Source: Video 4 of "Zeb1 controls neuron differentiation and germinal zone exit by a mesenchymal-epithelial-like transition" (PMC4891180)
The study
The authors raise or lower the transcription factor Zeb1 in mouse cerebellar granule neuron progenitors and granule neurons (CGNs), in culture and in cerebellar slices, and test what it does to their differentiation, shape and migration. They also add back individual candidate target genes of Zeb1.

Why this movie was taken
It is the Zeb1-overexpression condition in a set of movies that also includes control cells and Zeb1 cells with an added target gene. Cells purified from postnatal day 7 mouse cerebellum were nucleofected with expression plasmids and plated as a dissociated culture. Centrin2-Venus (green) marks the centrosome as a small spot; the paper also uses it as a cytoplasmic marker, so the cell body and processes can appear green. H2B-mCherry (red) marks the nucleus. Single field, spinning disk confocal. The printed clock (hours:minutes:seconds) runs from 00:33:04 to 02:03:01 over 46 frames, about 2 min apart if evenly spaced. Scale bar 10 µm.

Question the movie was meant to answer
How do Zeb1-overexpressing cells move, what shape do they have, and where is the centrosome relative to the nucleus over time?

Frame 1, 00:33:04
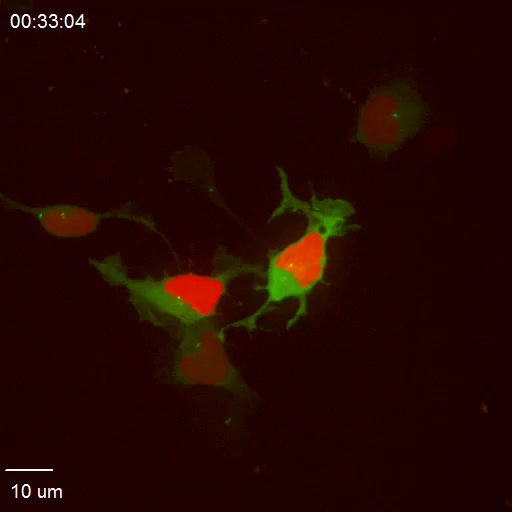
These are granule neuron progenitors and young granule neurons taken out of the cerebellum, where progenitors normally leave the cell cycle, grow axons and then migrate inward along glia. In that migration, earlier work shows a two-step cycle: the centrosome advances into the leading process, pulled with the cytoskeleton by actomyosin, and the nucleus follows. Zeb1, best known from epithelia as a repressor of adhesion and polarity genes, is forced up here to ask whether it keeps cells in an immature, less polarised state. Centrin2-Venus reports the centrosome and cell outline, and H2B-mCherry the nucleus; neither reports the Zeb1 level in each cell.

The cells already differ in how polarised they are. The most brightly labelled one sends branched protrusions from several sides and ends in a broad, ruffled sheet, probably actin-driven, with no single leading process. Its central neighbour has a wide, ragged cytoplasmic skirt on one side of an off-centre, angular nucleus, with its centrosome at the nuclear edge. By contrast, a spindle-shaped cell has two thin opposed processes and a centrin spot near the base of one, and the roundest cell holds its centrosome in a nuclear indentation. Whether any of them is travelling cannot be judged yet.

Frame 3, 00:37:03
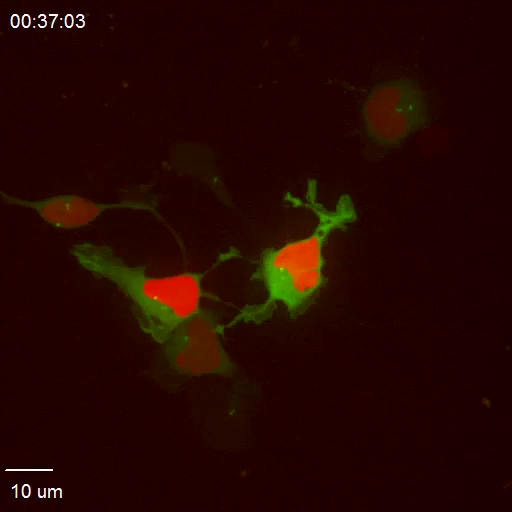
The central cell is now travelling, crawling away from the brightly labelled cell. Its nucleus moves steadily, about 4 to 5 µm in 4 min, in the direction of its ragged skirt, whose far end advances as a broad lamella. Behind it, the sheet facing the bright cell has thinned to threads, probably retraction fibres that still adhere. The main centrin spot keeps its place at the nuclear edge facing the advancing side, so centrosome and nucleus move together; no two-step cycle is visible at this sampling.

The bright cell rebuilds its protrusions instead: its ruffled sheet collapses into stubby lobes, while a rear branch retracts and ruffles appear elsewhere. Its nucleus shifts only modestly.

In the roundest cell, the single centrin spot resolves into two, some 2 to 3 µm apart, perhaps separating centrioles or a duplicated centrosome. In the spindle-shaped cell, the spot at the process base now lies alongside the nucleus, though other spots over that nucleus make the centrosome uncertain.

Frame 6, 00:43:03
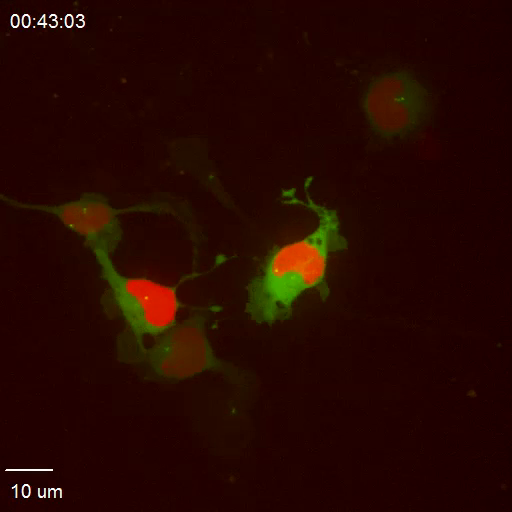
The central cell's nucleus is now catching up with its centrosome. The nucleus advances about 4 to 5 µm in 6 min, but the main centrin spot only about 2 µm, so their gap shrinks from about 4 to 2 µm and the spot passes from the leading nuclear edge to overlying the front half of the nucleus. A nucleus closing on its centrosome resembles the second step of the two-step cycle, though no centrosome advance came first here. In other work, nuclei of migrating granule cells can even overtake the centrosome (PMC3728923), so this alone does not show lost polarity. Actomyosin contraction behind the nucleus could drive it; it is untested here. Meanwhile its lamella narrows and reaches the spindle-shaped cell, spreading around that soma. The spindle cell moves about 3 µm toward it, by its own migration or by adhesion and traction. The rear threads retract into bulb-tipped stubs, supporting their reading as retraction fibres.

The dim cell beneath moves the same way, but keeps its centrosome on its leading side. The bright cell stays put: its nucleus rounds up, and its stubby lobes pull back into a broad ruffled sheet.

In the roundest cell, the two centrin spots come back to about 1.3 µm apart, which weakens the idea of progressive centrosome separation, though tilt could also shorten the distance.

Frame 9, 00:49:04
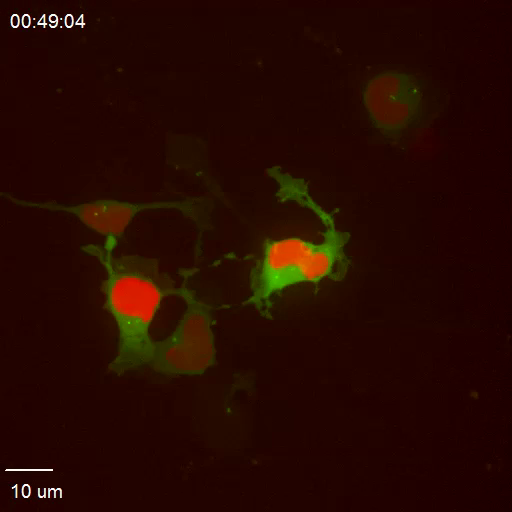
The central cell has lost its forward polarity and is building a new front. Its lamella on the spindle-shaped cell collapses to a beaded strand, while a broad sheet spreads on the opposite side of the nucleus. The main centrin spot shifts about 6 µm, from over the nucleus into the cytoplasm before that sheet, while the nucleus drifts about 4 µm in another direction. Microtubule and actomyosin forces probably reposition the centrosome; whether it precedes nuclear travel is not yet clear.

The spindle cell glides about 4 µm along its own axis, clear of the strand, with its centrin spots over the nucleus rather than ahead. The dim cell withdraws its lamella and reverses slightly, leaving its centrosome beside the nucleus.

The bright cell's nucleus constricts into two lobes but barely travels; its forked branch thickens into a sheet-tipped process, opposite the centrosome.

In the roundest cell the centrin spots separate steadily to about 5 µm, so my doubt about progressive separation was premature. Its nucleus remains uncondensed, giving no sign of mitosis.

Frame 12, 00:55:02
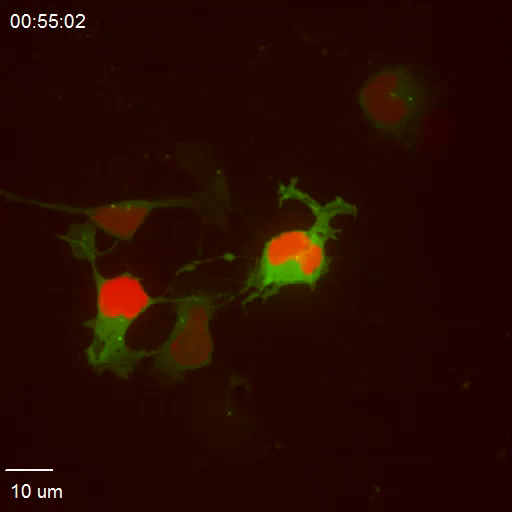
The central cell now shows a centrosome-first move. Within 2 min its main centrin spot advances about 4 µm into the new front as the nucleus is drawn the opposite way, more than doubling the gap between them to about 11 µm. The nucleus then springs back about 3 µm, but the gap stays near 8 to 9 µm. Front traction probably pulls the centrosome while rear attachments restrain the nucleus: a sheet persists beside the spindle cell and a thread toward the bright cell.

The bright cell uncouples centrosome from travel: its centrin spot moves steadily, about 6 µm, from open cytoplasm into the nuclear constriction, while the nucleus shifts only 1 to 2 µm and the long branch shortens and forks. In the dim cell, the centrosome leads the reversal, moving about 4 µm along a slower nucleus. The spindle cell keeps gliding, its spots beside the nucleus.

The roundest cell's spots return to about 4 µm apart, so their separation fluctuates and my "progressive" reading was too strong.

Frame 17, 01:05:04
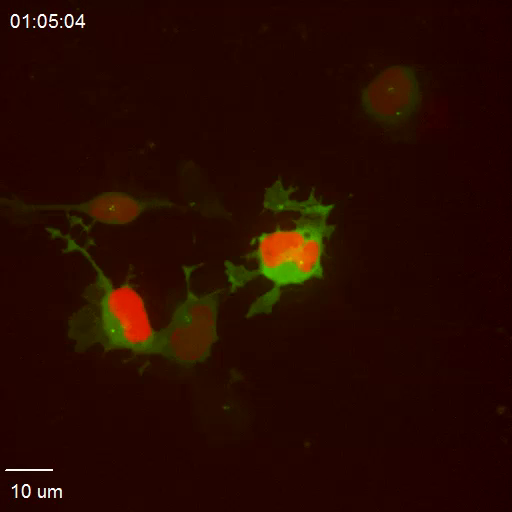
The central cell's centrosome-first step does not complete as a two-step cycle. In the first 2 min its centrin spot moves back about 5 µm toward an almost stationary nucleus, as the front shrinks to a stalk and a sheet re-expands beside the spindle cell. Competing fronts, probably each pulling on the cytoskeleton, could explain this recoil. After 01:01 the opposing sheet thins to a branched strand and a broad lamella respreads on the centrosome's side; the elongating nucleus then travels about 5 to 6 µm in 4 min, with the centrosome ahead at a nearly constant distance. The pair now moves together, and the cell body comes up against the dim cell.

The bright cell keeps exchanging sheets and lobes around a nearly stationary, lobed nucleus, its centrosome still in the constriction: active protrusion without net travel. The spindle cell's nucleus becomes oval, with its centrin spots over it.

In the roundest cell, the nuclear indentation disappears as the centrin pair swings around, perhaps because the cell rotates. The spots lie about 5 µm apart, with no chromatin condensation.

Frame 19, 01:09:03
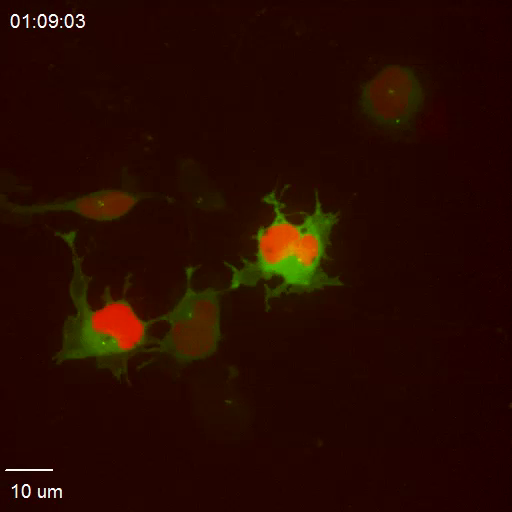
The central cell keeps travelling as a unit and pulls away from the dim cell. Its nucleus and main centrin spot each move about 3 µm, mostly after 01:07, with the centrosome ahead at a steady gap of roughly 5 µm. Their cytoplasmic contact thins by 01:07 into threads with gaps between, so adhesion is probably resisting departure. The nucleus changes from elongated to kidney-shaped, its hollow facing the centrosome, probably as the cytoskeleton pushes or pulls on a deformable nucleus. The lamella on the centrosome's side spreads, then draws into pointed corners with taut margins, while the strand toward the spindle cell widens again, so competing protrusions persist.

The spindle cell glides about 2 µm toward its thicker process, its centrin spots now slightly ahead of nuclear centre. The bright cell collapses its upper sheet and replaces a lower process with a new sheet, yet its nucleus barely travels. The dim cell stays nearly still.

The roundest cell's spots reach about 6 µm apart, still without chromatin condensation.

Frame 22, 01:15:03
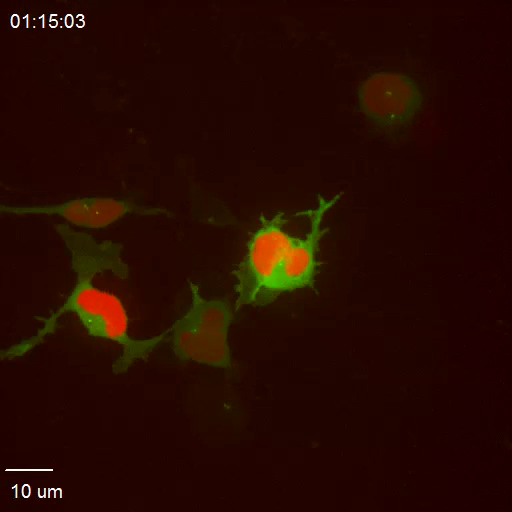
The central cell now consolidates its ragged skirt into a branched, three-armed shape. Its nucleus first slips about 1 µm back toward the dim cell, then between 01:11 and 01:13 nucleus and main centrin spot each move about 4 µm the opposite way. After that the spot nearly stops while the nucleus creeps about 1 µm. The centrosome therefore travels with the nucleus rather than completing a separate first step. The nucleus bends into a crescent around it, probably under cytoskeletal force. A fan spreads toward the spindle cell, a long process extends outward, and a strand with a broad foot still meets the dim cell, so its departure remains incomplete. Three competing anchors probably limit persistent travel.

The bright cell is no longer quite stationary: its nucleus shifts about 3 µm toward the dim cell, centrosome still at the constriction, while the growing branched process points away. The dim cell moves about 2 µm, its centrosome entering a nuclear notch. The spindle cell glides about 3 µm without its centrosome clearly leading.

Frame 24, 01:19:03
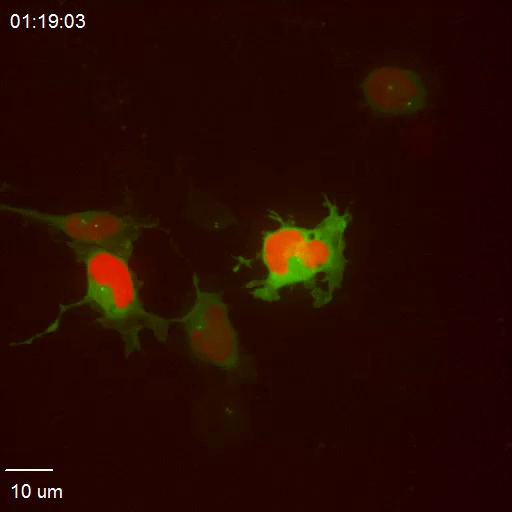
The central cell now travels nucleus-first, probably by hauling itself on its contact with the spindle cell. Its fan reaches over the spindle soma by 01:17 while the nucleus shifts only about 2 µm. The nucleus then surges about 5 µm toward the contact by 01:19. The main centrin spot moves as far, but stays in the nuclear hollow on the trailing side, so it does not lead this step. Behind, the long outward process withdraws into a thin, beaded thread, yet the strand to the dim cell holds. The spindle cell shifts about 3 µm sideways toward its neighbour, off its usual axis, which suggests it is being pulled.

The bright cell reverses about 3 µm away from the dim cell as its branched process broadens into a sheet on the new leading side; its centrosome remains at the constriction. In the roundest cell, one centrin spot swings around the nuclear periphery while their spacing stays near 5 µm, more like rotation than separation.

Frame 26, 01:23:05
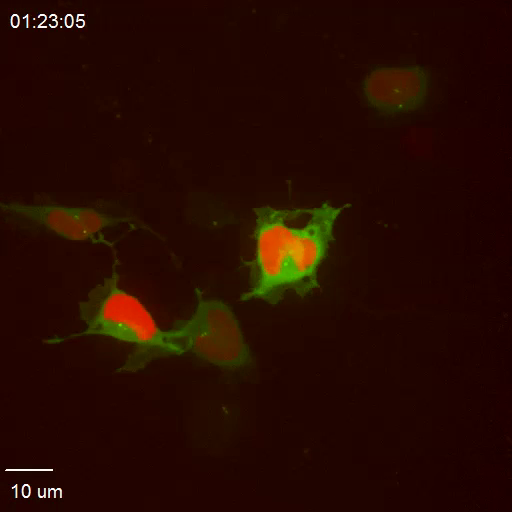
The central cell reverses and backs off the spindle cell, with its centrosome beside the nucleus and only slightly toward the new front. Its nucleus and main centrin spot both travel about 8 to 9 µm in 4 min, roughly 4 µm in each half, so they move as a unit rather than centrosome first. By 01:21 the nucleus is stretched along the path, a broad sheet has spread toward the dim cell and the old contact has narrowed to a neck. By 01:23 that neck is a beaded, branched tether, while the sheet has partly condensed into strands on the dim cell. Traction at this new front probably outcompetes the older adhesion. A sheet now spreads beside the tether, so polarity is again divided.

The spindle cell slides about 4 µm back along its axis as the contact thins, fitting release from the earlier pull. The bright cell drifts about 2 µm, its centrosome still in the nuclear notch, trading forked branches for a taut, cornered outline. The roundest cell's spots draw in from about 5.5 to 3.5 µm, again without chromatin condensation.

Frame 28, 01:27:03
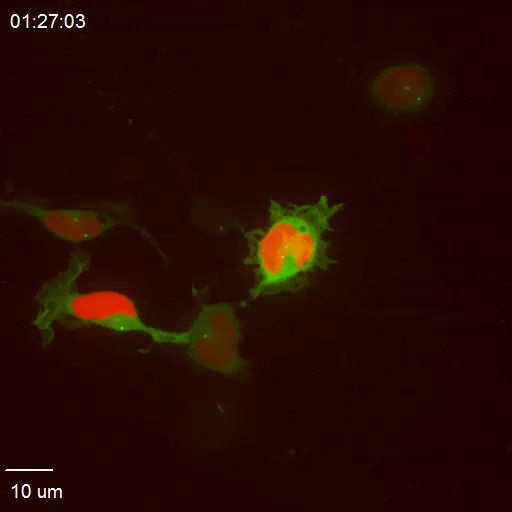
The central cell reverses yet again, now moving nucleus-first with its centrosome trailing. Until 01:25 its nucleus barely moves while a broad sheet spreads away from the dim cell and the lower sheet retracts. The nucleus then surges about 5 µm toward the new lamella by 01:27, but the main centrin spot follows by less than 2 µm, ending behind the nuclear centre near the rear stalk. Front traction, with or without rear contraction, probably drives this. The tether to the spindle cell thickens at 01:25 and is gone at 01:27, while the twin strands on the dim cell merge into one stalk. The cell now has a clear front and rear, but not the centrosome-led order of glial-guided migration.

The stalk does not visibly drag the dim cell, and the spindle cell stays put after the tether is lost. The bright cell trades its taut corners for short spikes around a stationary nucleus. The roundest cell's centrin pair tilts at a steady spacing of about 3.5 µm, again suggesting rotation.

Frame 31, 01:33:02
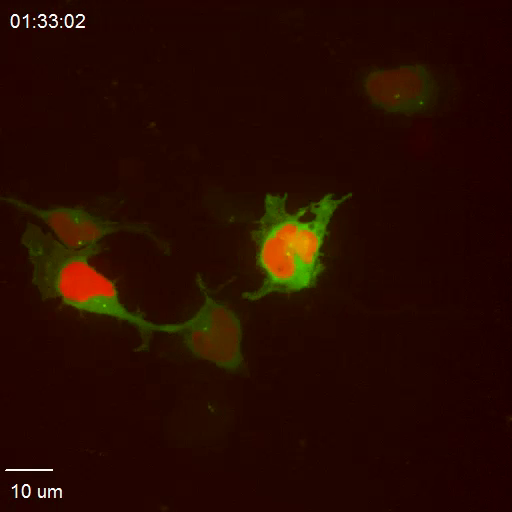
The central cell now sustains its nucleus-first polarity, the most persistent rear-centrosome travel since its last reversal. Nucleus and main centrin spot each move about 6 µm in 6 min along nearly the same path, and their gap stays near 6 µm, so the centrosome is carried behind the nucleus. Its front turns as it goes: the outer lobes withdraw while a sheet reaches the spindle cell by 01:29 and then spreads around that soma. Adhesion to this neighbour probably steers it, as earlier.

The stalk to the dim cell thins and lengthens without breaking; its footed side branch, where the stalk bends, is probably a substrate anchor. The dim cell shifts only about 1 µm. The spindle cell's nucleus tilts but hardly travels, so it is not clearly pulled this time.

The bright cell replaces its spikes with two upper arms and a tail around a stationary nucleus. In the roundest cell, the nucleus shifts away from the centrin pair, which widens to about 5 µm without chromatin condensation, so spacing is fluctuating again as well as rotating.

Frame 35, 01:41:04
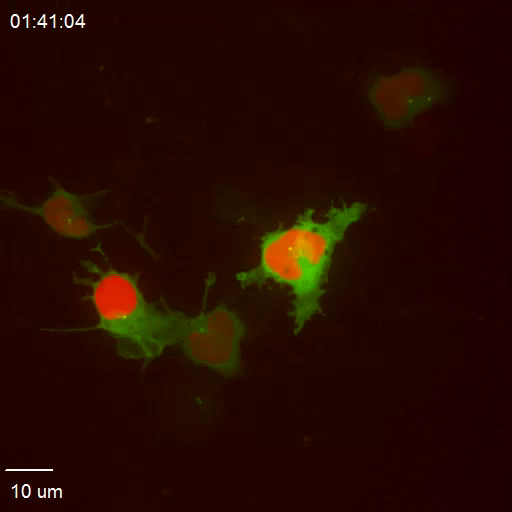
The central cell gives up its nucleus-first travel and reverses toward the dim cell, so its formerly trailing centrosome now lies on the leading side. Nucleus and main centrin spot advance another 2 to 3 µm toward the spindle cell by 01:35, then nearly stop as that front collapses. By 01:37 sheets spread from the old rear stalk, before the nucleus turns back. This suggests that protrusion, rather than centrosome relocation, sets the new direction. Both then travel about 9 to 10 µm by 01:41, the nucleus rounding up as the new lamella engulfs the stalk and reaches the dim cell. The abandoned front leaves spikes and a taut thread, probably retraction fibres, and part of the new lamella has already folded into ruffles.

The roundest cell, until now compact, spreads two lobes around a faint neighbour that shows only weak H2B signal, clearest at 01:37 and 01:39. Its nuclear indentation reappears on the side of this contact, beside the centrin pair, so bending around the neighbour probably reshapes the nucleus; its chromatin stays uncondensed. The dim cell hardly moves, while the spindle cell, released from contact, shifts about 3 µm away, mostly after 01:39. The bright cell swaps its arms for two opposed broad processes around an almost stationary nucleus.

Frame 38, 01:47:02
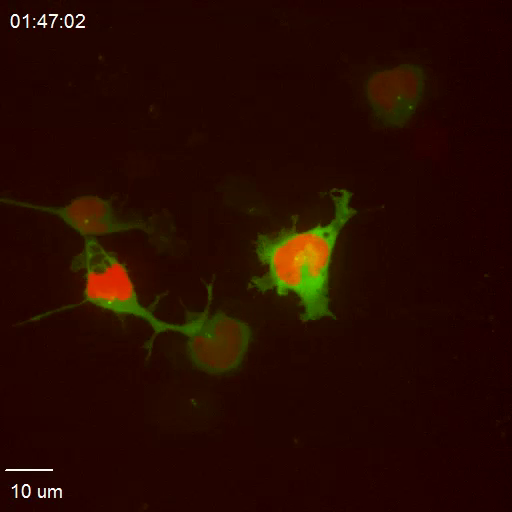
The central cell reverses yet again, toward the spindle cell, and the protrusion again comes first. By 01:43 its nucleus has edged only about 1 µm and not toward the spindle cell, yet the spikes on that side have already given way to a sheet reaching up to this neighbour. Nucleus and main centrin spot then turn back, about 3 µm each by 01:45 and about 4 and 5 to 6 µm in all by 01:47, with the centrosome still trailing. The lamella toward the dim cell opens a hole, then narrows to a branched stalk that holds. The new front folds into a mesh holding a row of rounded, centrin-poor compartments about 2 to 3 µm wide, and by 01:47 the nucleus is notched directly under the nearest one. A swollen vacuole, perhaps a macropinosome from the folding sheet, may be pressing on the nucleus, though cytoskeletal force there could also dent it.

The spindle cell slides 4 to 5 µm toward the process now tipped with a faint fan, mostly after 01:45. Its own traction or the new contact could contribute; its centrosome does not clearly lead. The dim cell shifts only 1 to 2 µm, and the bright cell remodels its processes around a slowly drifting nucleus. The roundest cell's centrin pair tilts and closes slightly to about 3 µm, without chromatin condensation.

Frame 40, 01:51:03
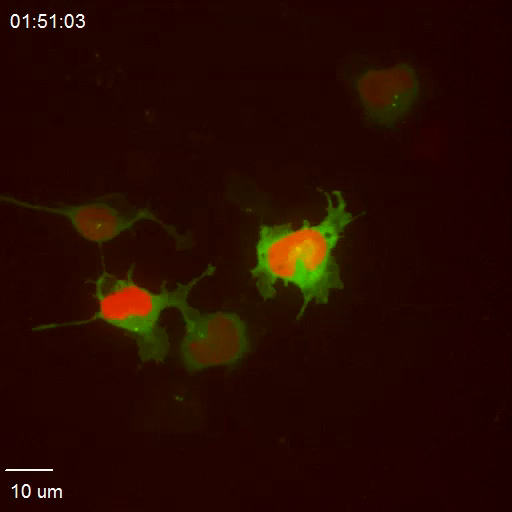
The central cell reverses toward the dim cell, now with its centrosome drawing ahead of the nucleus. By 01:49 sheets spread from its stalk while the contact with the spindle cell thins to a thread; nucleus and main centrin spot each retreat only about 2.5 µm. By 01:51 the spot advances another 5 to 6 µm and the nucleus about 4 µm, widening their gap from roughly 4 to 6 µm. Traction at a lamella newly spread beside the centrosome probably draws it forward, but the stalk is already reshaping into a thin branched arch, so the front is again divided. The nuclear notch becomes shallower, but the nucleus stays flattened beneath the rounded compartments although the contact beyond them is now only a thread. This favours local pressure from those compartments over a pull from the abandoned front.

The spindle cell shifts 2 to 3 µm, first toward the central cell, perhaps pulled by the tether, then toward its extending, fan-tipped process; its centrosome stays over the nucleus. The dim cell barely moves. The bright cell trades its lower process for a spike and ruffled sheets without much travel. The roundest cell's centrin spots swing and close to about 2 µm, without chromatin condensation.

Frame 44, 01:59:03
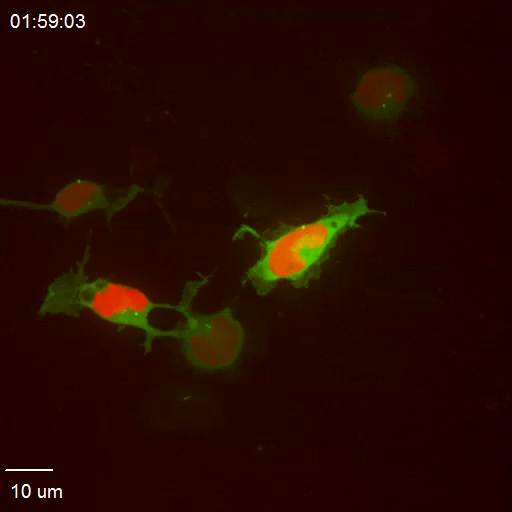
The central cell starts another centrosome-first step, then aborts it. By 01:53 its main centrin spot moves 3 to 4 µm toward the dim cell while the nucleus shifts only about 1 µm, widening their gap from about 6 to 8 µm. A second bridge to the dim cell forms, enclosing a gap, but the tether to the spindle cell is lost and a broad sheet opens on the opposite side. The spot then recoils over 6 min to between 4 and 5 µm from the nucleus, which edges only about 2 µm toward that sheet as the bridges thin and lengthen. Opposing traction probably stalls the nucleus and pulls the centrosome back. The rounded compartments at the base of the sheet persist, one about 4 µm wide at 01:53 denting the nucleus again, so they outlast any single protrusion.

The untethered spindle cell moves about 7 µm away, fastest around 01:57, reversing from its withdrawing fan-tipped process; two centrin spots now flank its nucleus, neither clearly leading. The bright cell becomes elongated without net travel, and its centrin spot appears to leave the nuclear constriction for the convex edge. The dim cell hardly moves. The roundest cell's nucleus smooths, without chromatin condensation.

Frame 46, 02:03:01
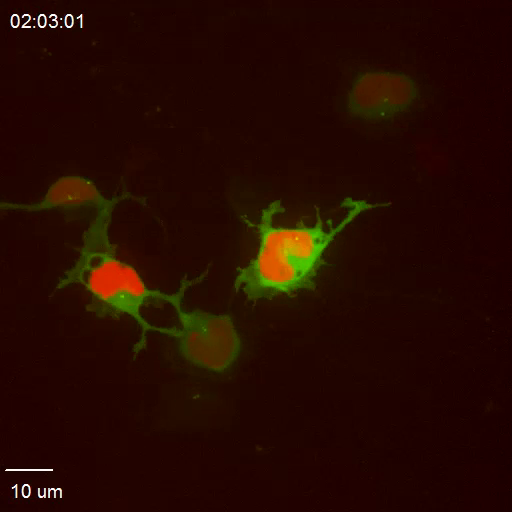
The central cell reverses once more, again nucleus-first and toward the spindle cell. Its far-side sheet sends a spike to this neighbour by 02:01 and becomes a broad bridge by 02:03, while the nucleus travels about 4 µm, mostly in the second half. The main centrin spot first lags, widening the gap to about 6 µm, then catches up by about 4 µm and settles in a notch on the nucleus's trailing side. Traction on the contact probably pulls the nucleus, while both bridges to the dim cell lengthen but hold.

The spindle cell's nucleus flattens on the side facing the contact and its fan thins to filaments, perhaps under tension. The bright cell rounds up from its elongated form with its centrin spot still outside the nuclear hollow. The roundest cell shows no chromatin condensation.

Over 90 min, the central cell's motility is vigorous but not persistent, with shifting fronts and no fixed centrosome–nucleus order. Linking that to Zeb1 needs the control movie.

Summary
Granule neurons advance by actin-driven protrusion, adhesion and cytoskeletal force on the centrosome and nucleus. In glial-guided migration, earlier work shows the centrosome entering the leading process before the nucleus (PMC4289176), although the nucleus can transiently overtake it in normal neurons (PMC3728923). In this movie, the central cell protrudes vigorously but does not keep one front. Its nucleus covers a path of about 100 µm yet ends only about 17 µm from its start. It covers most of that by 00:55, and from then to 02:03 it gains only about 4 µm net despite repeated surges.

Its reversals often follow a new sheet or neighbour contact: it moves toward the spindle cell at 01:19, toward the dim cell by 01:23 and 01:41, and toward the spindle cell again by 01:47 and 02:03. Opposing adhesions probably limit its persistence. The bright cell remodels its branches and sheets around a lobed nucleus, with only about 4 µm net displacement. The spindle cell glides about 11 µm, then largely retraces its path. The dim cell travels little. The roundest cell creeps about 8 µm by 01:27 and then partly back, folding around a faint neighbour near 01:37, with no mitotic chromatin condensation.

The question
The movie answers the question well for the central cell. Motile cells change direction; the most active ones are multipolar with shifting sheets, while the spindle cell remains closer to bipolar. The central cell's centrosome stays within about 11 µm of its nucleus without a fixed order: in its 28 larger steps it lies ahead in 17 and behind in 11. Its centrosome-first moves at 00:51 and 01:53 recoil rather than complete a two-step cycle.

In the authors' control field, by contrast, cells carry long thin neurites without broad sheets. Two mobile control nuclei move about 1 µm per 2 min and keep about 0.35 to 0.4 of their path as net displacement, against about 2.2 µm and 0.17 for the central cell. That fits a Zeb1 effect on shape and persistence, but these are single fields with few cells, and no marker reports Zeb1 level per cell. Paired or overlying centrin spots make the spindle and bright cells' centrosomes less certain.

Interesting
First, the central cell reverses without clearly relocating its centrosome. At 00:55, 01:19, 01:41 and 02:03 it lies on roughly the same side of the nucleus, away from the spindle cell, so travel direction decides whether it leads. Protrusion may set direction here. I am moderately sure; local photoactivation of Rac, with microtubules and centrosome labelled, would test it.

Second, neighbours may act as traction anchors. The central cell surges toward new contacts, and the spindle cell shifts toward it at 01:19 and slides back as the contact thins. Confidence in pulling is moderate to low; cutting bridges by laser, traction-force imaging and isolated-cell plating would test it.

Third, two centrin spots vary from about 1 to 6 µm apart in both the roundest and the spindle cell, without chromatin condensing. A control cell also shows two widely spaced spots, so this is unlikely to be specific to Zeb1. In an epithelial line, losing the centrosome linker raises mean spacing only from 1 to 2.5 µm (PMC4441491), so these are wide gaps. Loose centriole cohesion, a duplicated centrosome in a progenitor, or a Centrin2 overexpression effect could explain them. The fluctuation is fairly certain, though tilt contributes. Z-stacks with γ-tubulin, rootletin and cell-cycle markers would distinguish these.

